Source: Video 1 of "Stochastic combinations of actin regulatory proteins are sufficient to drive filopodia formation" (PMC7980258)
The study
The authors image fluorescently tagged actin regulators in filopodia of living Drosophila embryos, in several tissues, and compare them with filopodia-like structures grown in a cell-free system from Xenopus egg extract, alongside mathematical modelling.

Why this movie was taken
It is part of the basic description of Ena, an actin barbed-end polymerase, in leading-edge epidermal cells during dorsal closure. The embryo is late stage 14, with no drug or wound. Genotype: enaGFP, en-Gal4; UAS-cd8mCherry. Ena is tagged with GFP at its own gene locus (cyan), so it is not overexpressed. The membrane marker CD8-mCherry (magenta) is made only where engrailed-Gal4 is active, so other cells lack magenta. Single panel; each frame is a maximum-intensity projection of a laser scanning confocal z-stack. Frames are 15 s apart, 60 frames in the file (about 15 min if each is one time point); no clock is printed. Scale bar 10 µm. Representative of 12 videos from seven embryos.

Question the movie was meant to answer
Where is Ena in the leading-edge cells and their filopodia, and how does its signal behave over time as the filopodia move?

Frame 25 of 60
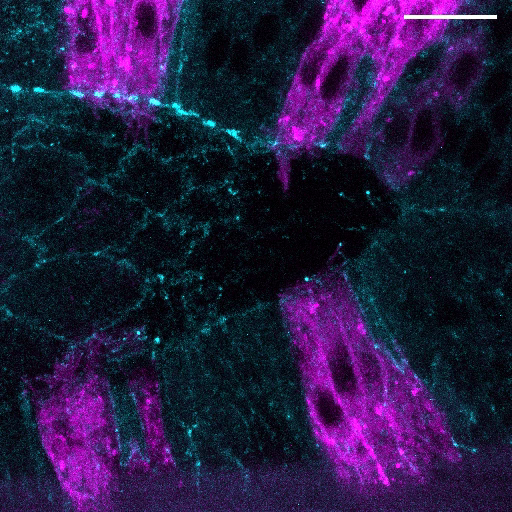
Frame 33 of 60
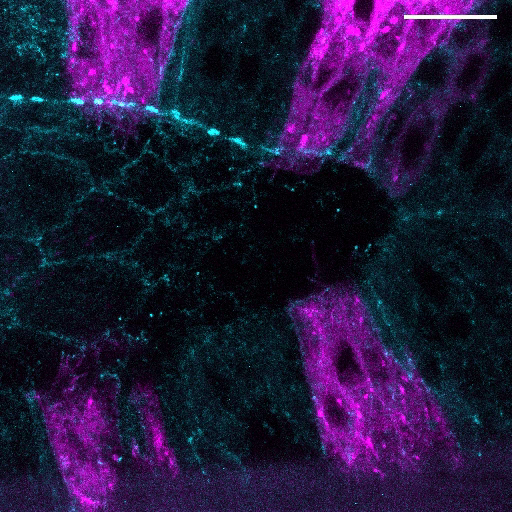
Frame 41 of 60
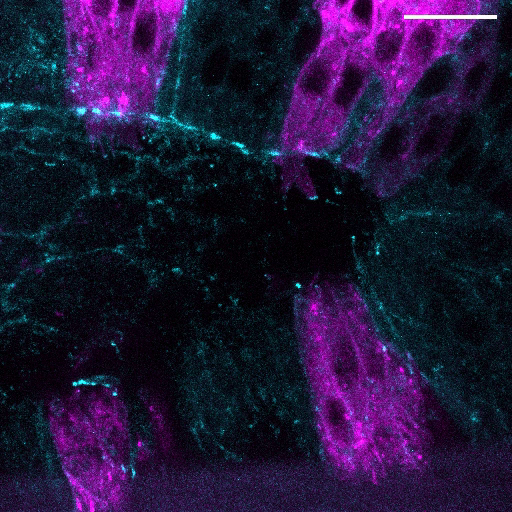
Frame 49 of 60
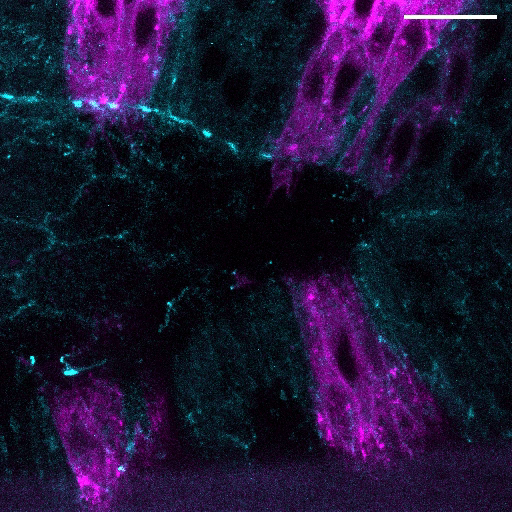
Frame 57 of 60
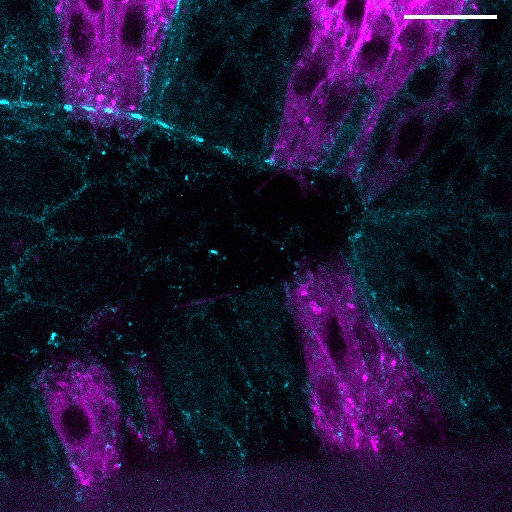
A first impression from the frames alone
A broad Ena front is gathered into one tip spot as the protrusion narrows. Frames show an Ena-fronted fork (41), a blunt protrusion with a continuous front band (43), a narrower and brighter cap (44), then a compact spot on a tilted protrusion (46). Earlier notes measured the band shrinking from about 2.3 to 0.9 µm while losing much less total signal than width. The background describes filopodial tips, not inheritance of a lamellipodial Ena front by a tip. Inference: existing Ena-bearing barbed ends converge, or Ena clusters coalesce, instead of a tip complex forming from nothing. This would make cluster size depend on the width of the parent front.

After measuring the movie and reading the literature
Broad Ena front shrinks to one tip spot
In one fly embryo cell, a broad protrusion edged with the actin-building protein Ena narrowed to a blunt finger while its Ena line became a brighter spot holding about 70% of the line's signal, but this was clear in only one of three marked narrowings, and whether the same Ena molecules moved into the spot cannot be told.

The test that would settle this, bleaching half of the Ena front and following it in fast volumes, cannot be done on this file. What follows is one well-seen event and a mechanism that stays open.

Leading-edge cells closing the fly embryo's back put out broad sheets and thin filopodia, with Ena where actin grows at their ends. The first reader saw a sheet narrow and its Ena front shrink to a spot, and proposed that a tip inherits the Ena of the front before it.

The sequence is real in this one protrusion. At frame 43 it carries a beaded Ena line across a flat end; by 45-46 it is a narrower finger with a compact bright cap. From 43 to 46 the line shortens from 2.27 to about 0.9-1.0 µm, total Ena falls to about 70%, and peak brightness rises from 128 to 208. Membrane behind it narrows without brightening, which favours true narrowing over an edge-on view. Saturation and repeated frames are excluded.

Inheritance is weaker. Ena is not a fixed stock: it climbs from 2261 in frame 39 to 6470 in 43 and is almost gone at 47, where leaving the imaged depth may contribute. The first narrowing step loses Ena in proportion to width; one interval carries the concentration. Spots change by x0.61-1.83 between frames anyway. Two more marked protrusions closed to one tip, and in 30 s kept 0.44 and 0.51 of their Ena, against 0.66 here. So concentration with most signal kept is seen in 1 of 3, and the three are not clearly separable given the noise. The final spot is of ordinary size for its width.

The best account is a sheet that truly narrows with partial convergence of its Ena, alongside addition and loss. The slow, partial recovery of Ena in cell-free tips (about 38%, half-time near 24 s) would allow it. Loss at the flanks plus fresh recruitment at the tip is a serious rival; 15 s frames cannot follow molecules.

The paper's figures of this experiment show formed filopodia with variable Ena tips, not this transition. The idea is established: convergent elongation is one of the paper's cited models, and Ena-rich fans giving rise to filopodia were reported in Drosophila cells overexpressing Ena. What is left as new is a single in-embryo example at endogenous level with a rough signal balance. No second dorsal-closure Ena movie was available; V2, V3 and V5 did not test it.

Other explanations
1) Local turnover (about 30%): Ena is lost at the vanishing flanks and newly recruited at the surviving tip. For: Ena goes 2261 to 6470 in 60 s and is nearly gone at 47; event 2 lost 41% in the 15 s when two spots became one. Against: nothing excludes it; needs bleaching.
2) Edge-on view of a turning sheet (about 10%). For: the protrusion tilts in 46, a bright fold-like edge appears in 42, and the projection hides z. Against: an edge-on sheet should have brighter membrane; mean red did not rise while summed red fell 51% (45) and 62% (46).
3) Focus or stack truncation (about 5%) as the cause of narrowing. In 47-48 the patch looks cut off from its base, so the loss of Ena at 47 may be a z effect; 43-46 stay attached.
4) Saturation, duplicate frames, bleaching: not supported.
Claim that tip size is set by the width of the parent front: not supported, and not testable with one event. Across the movie spot total scales with spot length (log-log slope 1.18, CI 1.09-1.27, N=315), partly because both come from the same threshold. The event moves from the 4th percentile of that relation (43) to the 90th (46), which favours some concentration, but its final total, 4994, is inside the interquartile range of 0.8-1.3 µm spots (2626-5107, N=66).

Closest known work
Nearest: PMC3992947 (opened by passages). In Drosophila D16 cells overexpressing Ena, filopodia 'were seen to emerge from fan-like broad protrusions by a process resembling convergent elongation', and filopodia merged into fans; fans with Ena at the edge were rare in wild type (2/62 fixed cells). Same: Drosophila, Ena, broad front to spike. Different: overexpression, culture; no Ena total through the transition in the passages read. Left as new: one endogenous-level, in-embryo example with a rough signal balance.
PMC5651867 (opened by passages): myosin X puncta move sideways along the edge, fuse and converge actin before a filopodium forms; other protein, cultured cells.
PMC7239657 (opened by passages): argues microspikes, which need Ena/VASP, form only by convergent elongation, citing Svitkina 2003; mouse cells, no tracking of a front into a tip in the passages read.
PMC4543927 (opened by passages): lamellipodin clusters Ena/VASP and tethers it to actin; possible mechanism only.
PMC7296148 (abstract only): filopodium drift and collision.
Recalled, not opened, leads only: Svitkina 2003; work on VASP/lamellipodin tip complexes fusing and splitting.

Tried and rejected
Edge-on rotation: disfavoured by membrane brightness. Saturation and repeated frames: none. Conservation as a rule, tested on two more marked events (threshold 25). Event 2, lower sheet: a fork with an Ena spot at each corner closes to one tip; summed Ena 3783 (frame 50), 2243 (51), 1681 (52), 950 (53), 1079 (54). Event 3, same upper cell, looser match because it starts as a thick spike with two tip spots by frame 23, not a flat front: 4064, 3684, 2061 (frames 22-24), no tip spot detected in 25, 1348 in 26. Automatic narrowing pairs (6, one being the present event, some in unmarked cells) all lost signal, x0.49-0.84; widening pairs (8) gained x2.2-6.9 in six and were near x1.0 in two. Pairing at 15 s is unsafe and thresholded width and total are coupled, so these are only indicative. A large unmarked Ena sheet (frames 37-52) repeatedly opens and closes into a band, but without a membrane marker this cannot be told from folding.

